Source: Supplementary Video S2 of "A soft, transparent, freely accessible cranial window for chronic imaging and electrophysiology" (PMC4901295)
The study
The authors replace the skull, and in rats also the dura, with a thin, flexible, transparent PDMS sheet (about 0.3-0.4 mm) glued to the skull around the exposed cortex. They test it for repeated imaging, electrical recording and injection.

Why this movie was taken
It belongs to the tests of reaching brain tissue through the cover. The animal is a rat (male Sprague-Dawley rats were used) with the dura removed under the window. A soft, thin multi-channel recording electrode, too flexible to pierce PDMS unaided, is used with a small slit made in the PDMS by a 29-gauge insulin syringe needle. The view is a single magnified colour panel of the cortical surface through the window; there is no fluorescent marker. Blood vessels appear red on paler tissue, and the electrode is the dark-tipped shaft coming from the upper left. Age of the window, frame interval, playback speed and scale are not given; many frames are duplicates.

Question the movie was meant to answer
What happens to the electrode, the PDMS cover and the cortical surface when a soft electrode is used through a slit in the window?

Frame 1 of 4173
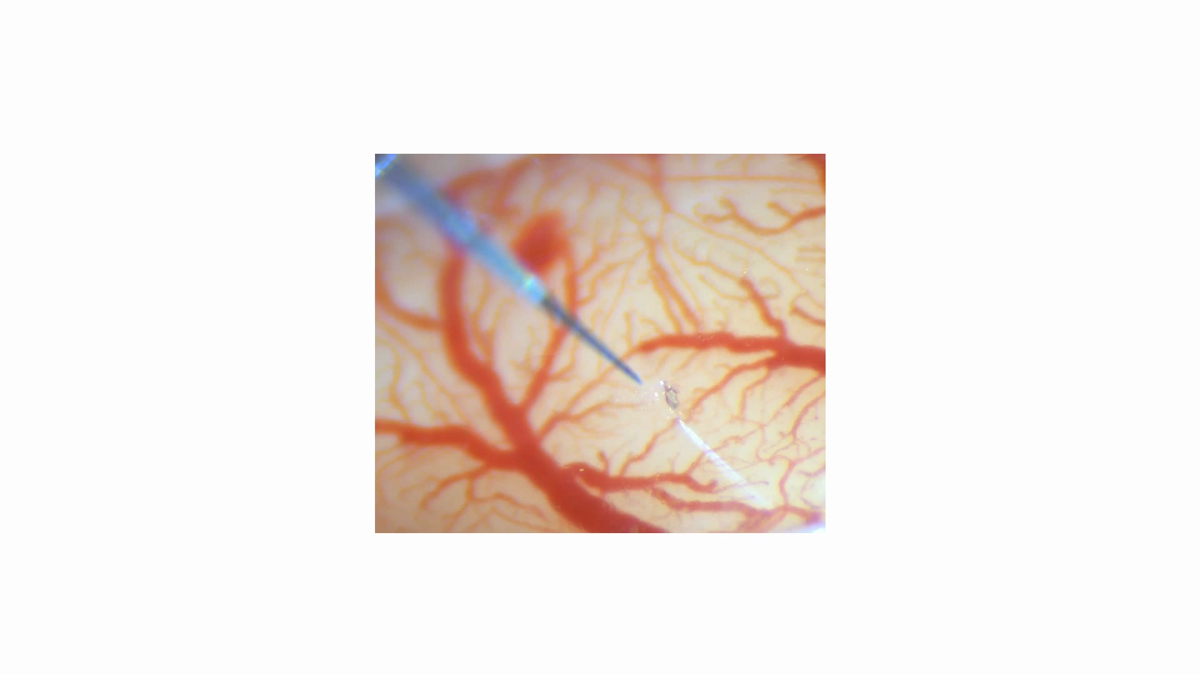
The living tissue here is rat cerebral cortex with its pial circulation. Haemoglobin makes the contrast, so blood-filled vessels stand out against paler cortex. Pial arteries spread over the surface and send arterioles down into the tissue, and venules return blood to surface veins. The wide trunk that gathers several branches is probably a vein, though a single still cannot show flow direction. With skull and dura gone, the thin arachnoid and pia are the main membranes left over the neurons, and the PDMS sheet takes over the job of sealing and protecting them.

The experiment asks whether a soft probe, which would buckle against intact silicone, can pass through a small slit without tearing vessels, causing bleeding or deforming the cortex. Even a soft probe must still cross the pia, which can dimple before it yields.

At this point the electrode appears to be poised before entry: its straight tip ends just short of a small irregular mark that is probably the slit, over a patch with only fine vessels. The large vessels are filled and continuous, and no blood is spreading near the tip. A diffuse red patch beside the shaft could be an out-of-focus vessel or a small earlier bleed; it predates any insertion seen here.

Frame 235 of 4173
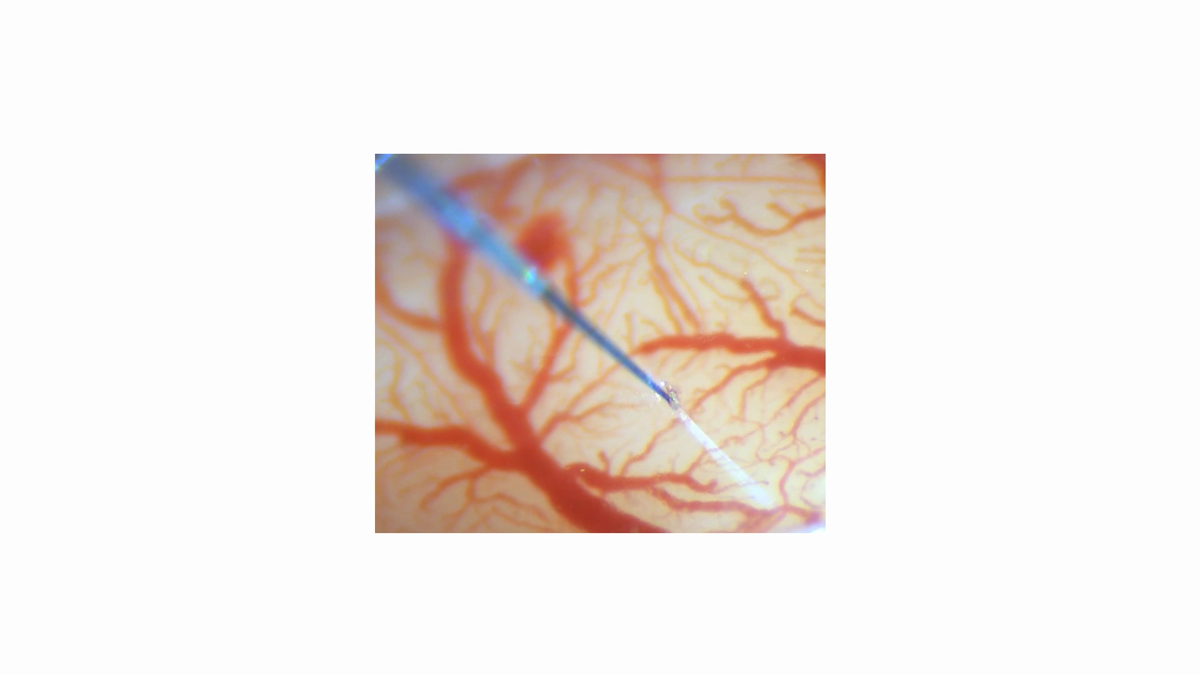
The cortex is not yet visibly responding, which suggests that little of the probe's force is reaching it. The electrode closes the gap to the presumed slit early in the interval, then creeps a little further until its tip overlaps the mark. It stays nearly straight, so it is probably either resting at the slit or just engaging it, without the buckling expected if a soft shank were pushed hard against intact silicone. From above, these frames cannot show whether the tip has passed beneath the PDMS or touched the pia.

If the tip were dragging or strongly indenting the pia, the attached surface vessels should shift or bend around it. Instead, the fine branches beside the slit and the larger trunks keep their courses and remain filled, with no blood spreading from the contact point. The earlier diffuse red patch also does not grow, which argues against active bleeding there but does not settle its origin.

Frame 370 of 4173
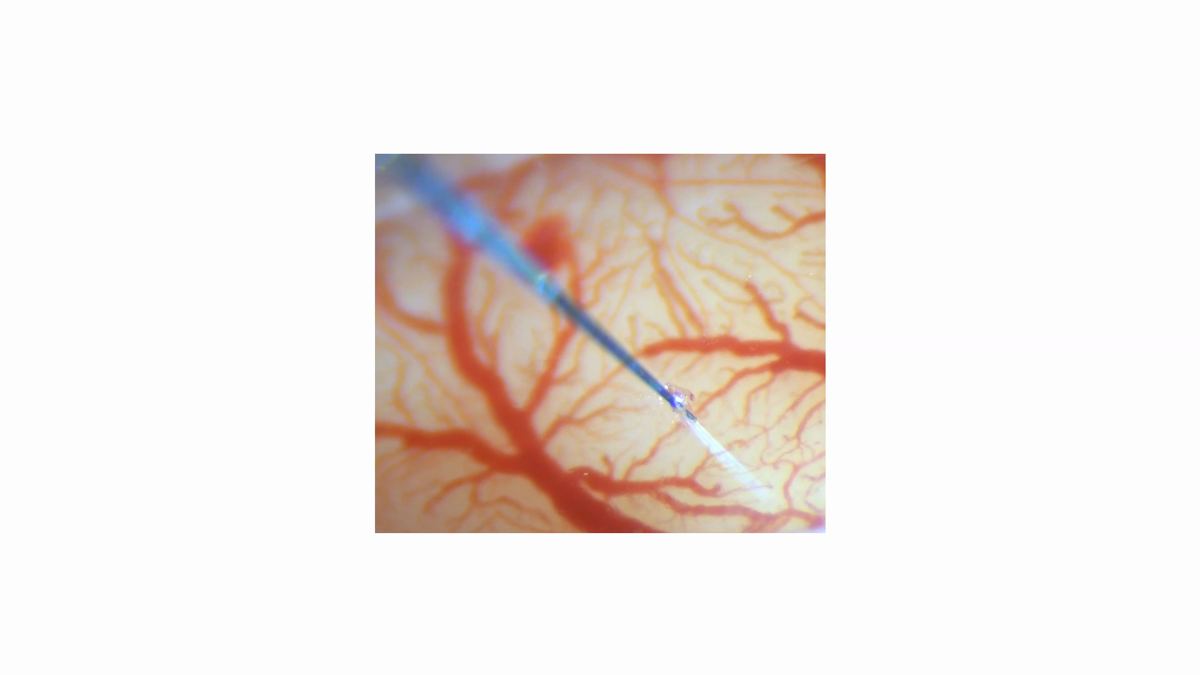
The cover, rather than the cortex, seems to take most of the load as the electrode starts to pass through the slit. The probe stays essentially still for most of the interval, then advances late. A short dark segment of its tip now extends beyond the slit mark, so it has probably slipped through or between the slit lips, although a view from above cannot prove its depth.

The silicone lips part and fold up beside the shank, as expected of soft PDMS opening elastically. The shank stays nearly straight, so resistance is still below what would buckle it.

The pial vessels make a sudden shift here, but all together and by the same amount. The same jump and return recurs about every 40 frames, whether or not the probe moves, so it is almost certainly breathing. In anesthetized rats, breathing adds a 1-2 second rhythm to electrode insertion force (PMC8323825). Between breaths the vessels barely move and remain filled, without new blood at the tip, so there is no sign of dimpling or rupture. Whether the probe has reached the pia is still unclear.

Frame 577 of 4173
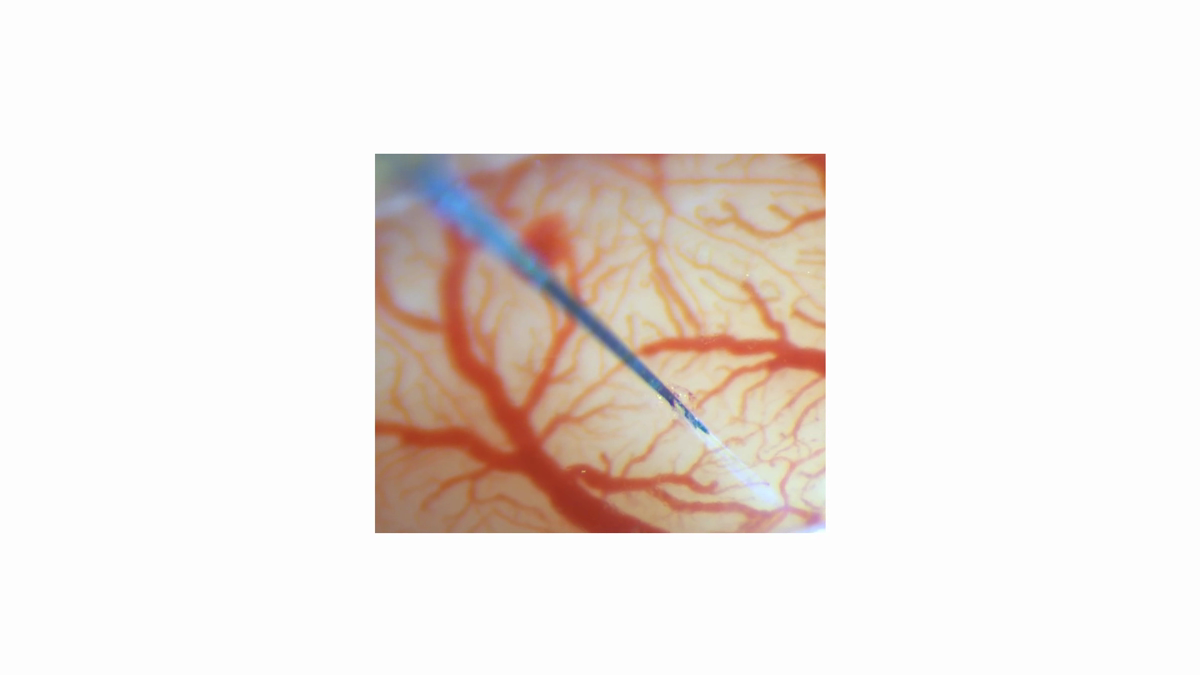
The electrode is now sliding through the slit instead of dragging it along. The dark segment beyond the mark roughly doubles, gaining length early, pausing, then advancing again late. Over the same interval the slit holds its place against the vessels, so the silicone lips have probably stopped stretching and are letting the shank slip past. The shank stays nearly straight, meaning friction is still below its buckling load.

The tip remains dark and fairly distinct. Cortex scatters light strongly, so a tip buried in it should fade; this one more likely lies within the PDMS thickness or in the thin fluid space above the pia, although a very shallow entry cannot be excluded.

The fine branches beside the tip hold their places and stay filled. Farther out, however, vessels on both sides of the shank have begun to drift inward, by roughly a sixth of the shank's width between breaths. A shift larger at a distance than at the tip suggests the PDMS sheet is starting to flex or press on the cortex, not that the tip is dragging the pia. Vessels show through the pale streak ahead, which has widened as the shank came closer, so it is probably a reflection off the PDMS rather than blanched cortex.

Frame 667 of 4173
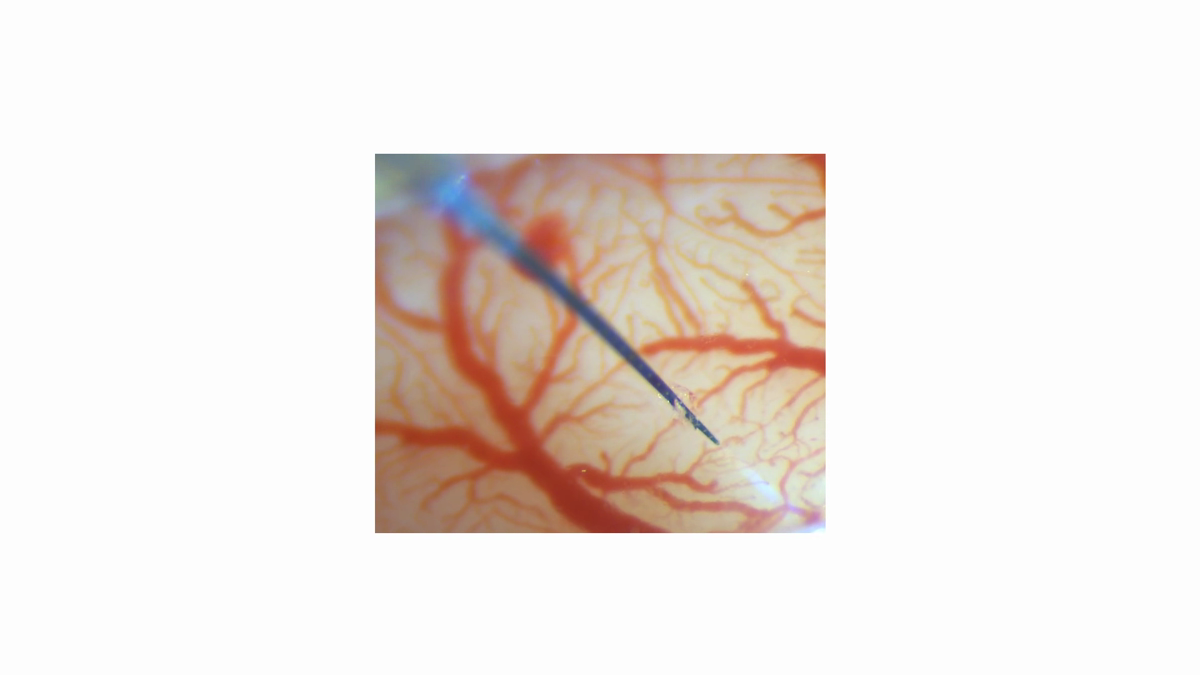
The electrode keeps sliding through the slit in small steps, and the cover now passes a broad, gentle load onto the cortex. The segment beyond the slit lengthens by roughly a quarter to a third while the lips hold their place, and the shank begins to bow very slightly.

Vessels well to either side of the shank drift inward by about a quarter of its width, while the branches next to the tip move less. A load applied by the tip itself should do the opposite, so the PDMS sheet is probably being pressed down by friction in the slit. A flexed sheet could also bend the light path and exaggerate the shift.

The tip is still a sharp, dark point, which argues against deep burial in scattering tissue. It has just reached the edge of a fine pial vessel crossing its path. That vessel remains filled and continuous, so light contact is possible but compression is not yet evident.

Most of the pale streak ahead disappears late, together with the shank's sheen, which fits a reflection. No blood appears at the tip, and the older red patch does not spread.

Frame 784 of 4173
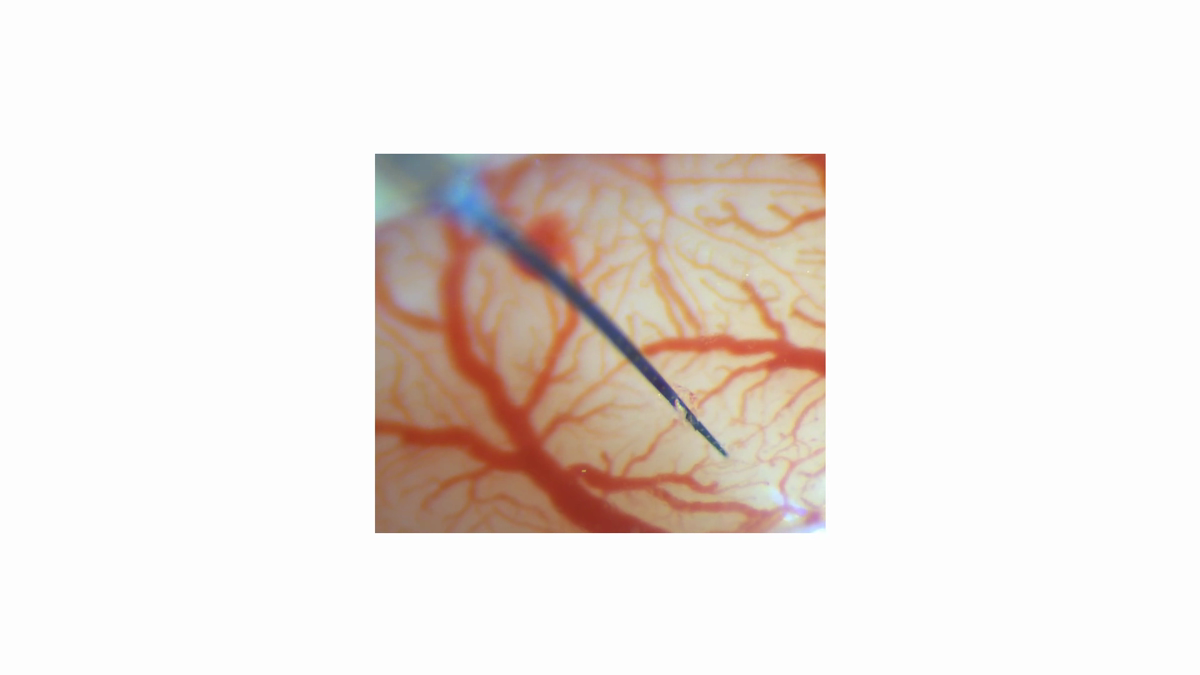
The tip now presses on the pia, and a fine pial vessel in its path starts to lose its blood contrast. At the start of the interval this vessel runs unbroken past the tip. As the tip slides across it, the part beside the tip pales by roughly a quarter and is carried along by about half the tip's width. Vessels farther away keep their contrast, so the change is local rather than a change of lighting. Compression pushing blood out of the vessel is the likeliest cause, although sinking into a dimple, slightly out of focus, could also pale it.

The segment beyond the slit lengthens by about a quarter while the lips keep their place. The shank now bows clearly, so part of the push is stored as bending. The broad inward drift of the vessels also increases a little, but the movement is becoming strongest next to the tip, as expected when the probe rather than the cover loads the cortex.

The very end of the tip begins to soften in outline. This fits a tip resting in a shallow dimple or just under the surface; whether it has pierced the pia cannot be told. No fresh blood is visible.

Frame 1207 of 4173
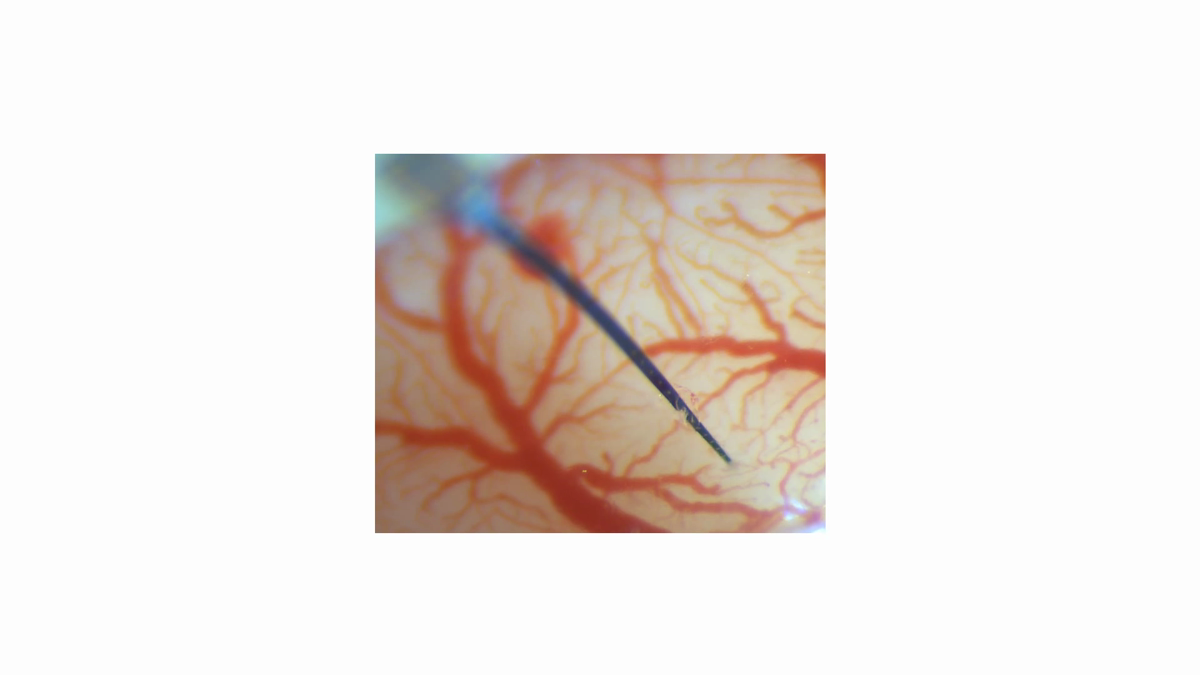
The electrode meets more resistance, and the cortex visibly dimples around the tip. The nearest fine branches are now drawn toward it by about the tip's own width, and vessels farther away by less than half as much. The pull comes from both sides and weakens with distance, as expected of a surface pushed in at the tip.

The tip gains only a little length beyond the slit, mostly early, while the holder end advances about twice as far and the bow deepens. The lips barely shift. Friction along the longer length in the slit probably adds to the load, but the dimple shows that a real share reaches the pia, whose collagen-rich surface resists a blunt, soft probe.

The fine vessel that the tip crossed fades to about half its original contrast, while distant vessels do not change. Local compression is likely, with defocus in the dimple as the alternative. In mouse cortex under a window, electrode insertion also displaced tissue and sometimes compressed or tore vessels (PMC7011942).

A grey haze surrounds the tip, so it may lie in the dimple or just beneath the surface; penetration is not shown. No fresh blood appears.

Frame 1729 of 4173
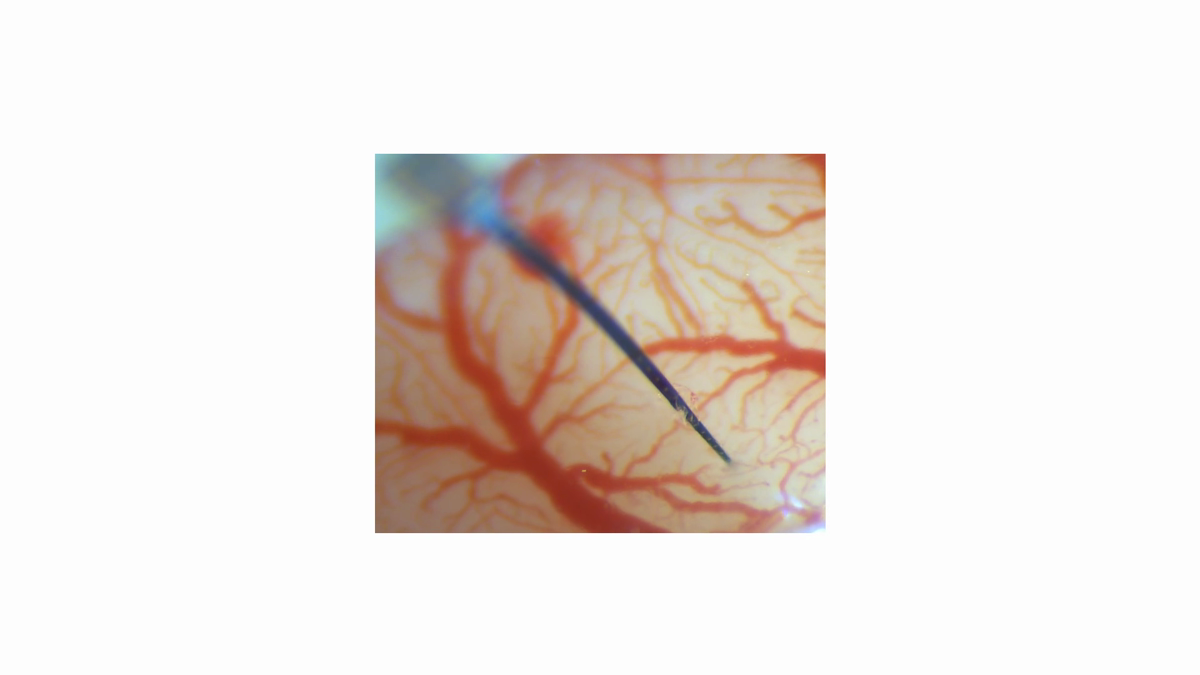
The electrode makes a last small push and then stalls, and the loaded cortex slowly gives back part of its displacement. Until about frame 1300 the holder end and tip creep forward and the inward pull on the pial vessels reaches its peak. The holder, bow and tip then stay nearly fixed, yet the field-wide displacement falls by about a fifth.

A decline under an almost stationary probe is what viscoelastic brain should show: stress relaxes as the tissue rearranges and fluid moves away. Slow slip or creep in the silicone could contribute. The branches closest to the tip stay drawn in by about its width and the fine vessel there remains faint, so the local dimple persists. Because many frames are duplicates and the playback speed is unknown, no time constant can be given.

The whole field still jumps about every 40 frames with breathing, and the free end of the soft shank rides along with the nearby vessels. Such compliance should limit rubbing between probe and tissue. The haze at the tip persists, and no bleeding is visible.

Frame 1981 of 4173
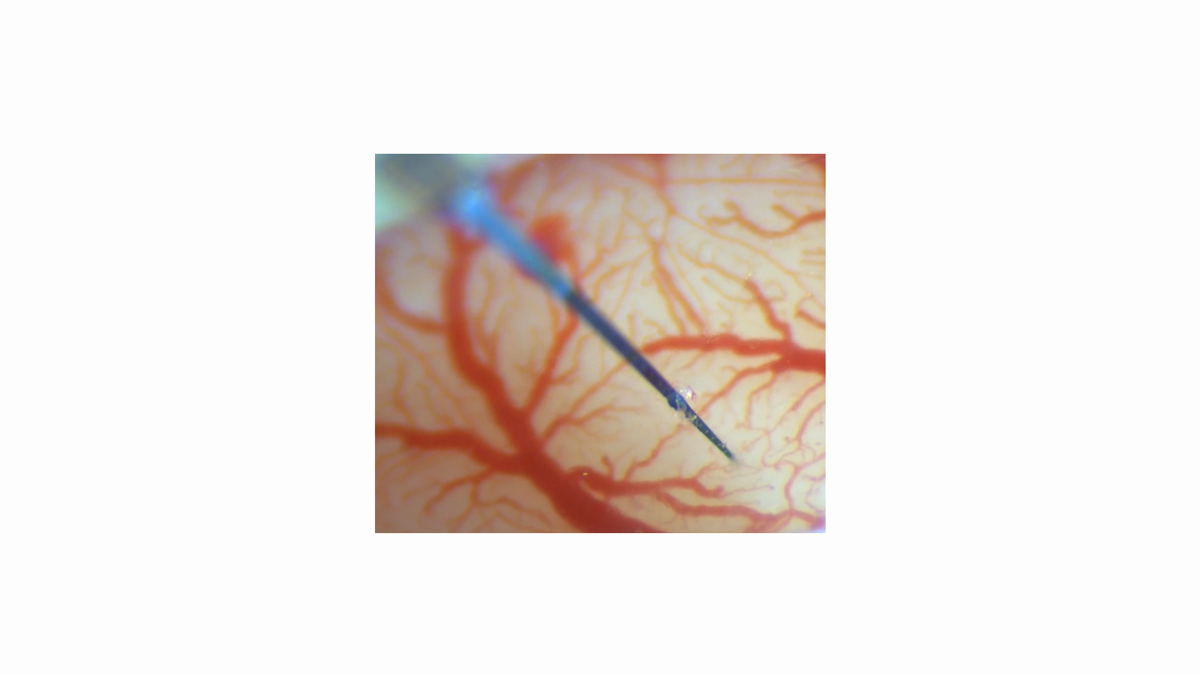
The cortex springs back as the electrode is eased off, and the cover is then lifted slightly. The first half of the interval is almost static. Between about frames 1830 and 1885 the field-wide inward pull on the vessels collapses almost to zero, roughly within one breathing cycle. The slit lips jump back toward the holder at the same time, which suggests that the PDMS had been pressed down by the gripping shank and was suddenly freed. The shank unbends more slowly and still keeps part of its bow.

After about frame 1920 the distant vessels shift slightly outward, past their resting places. The lips have turned glossy and uneven, so the retreating shank is probably pulling them, and the sheet, upward.

The tip itself backs off by about its own width. Next to it, the fine branches return only part of the way and the compressed vessel has barely begun to regain contrast, so local contact with the pia persists while the broad load has gone. No fresh blood appears at the tip. The older red patch is more exposed because the shank has straightened, not because it has grown.

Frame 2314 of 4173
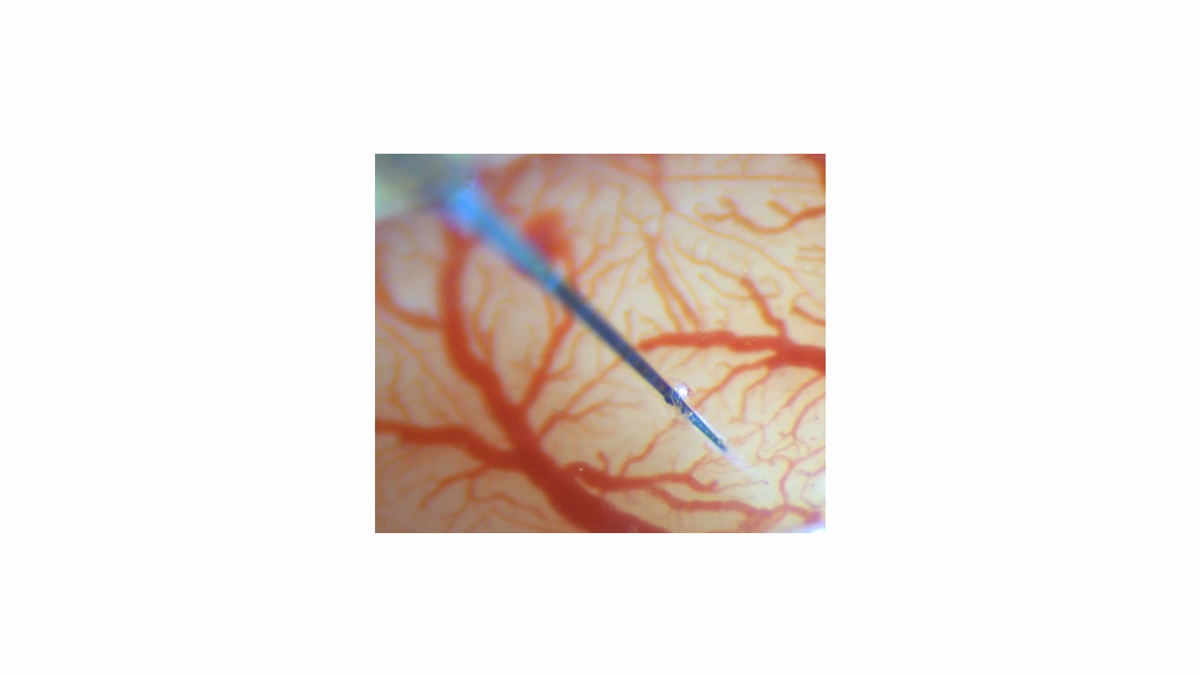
The electrode is drawn back in small pulls, and each pull tugs the cover and cortex slightly the other way. Distant vessels move outward by a fraction of the shank's width as the probe retreats, then partly settle before the next pull. This is how a silicone slit that grips the shank should behave: the sheet tents up, then slips and relaxes. Friction also reverses the force on electrodes withdrawn from rat brain (PMC8323825), so drag by tissue on the tip could contribute.

The tip retreats by about its own width, and the electrode sites along the dark segment move back with it, so this is real withdrawal. The shank continues to straighten.

The fine branches beside the tip return close to their resting positions, and the faded vessel there regains part of its contrast. The local dimple is therefore relaxing and the compressed vessel is probably refilling or coming back into focus. The haze at the tip fades in parallel.

The segment beyond the slit starts to glint and a pale streak reappears ahead of it, which fits a change in reflection as the surface angles change. No blood is yet seen emerging as pressure eases.

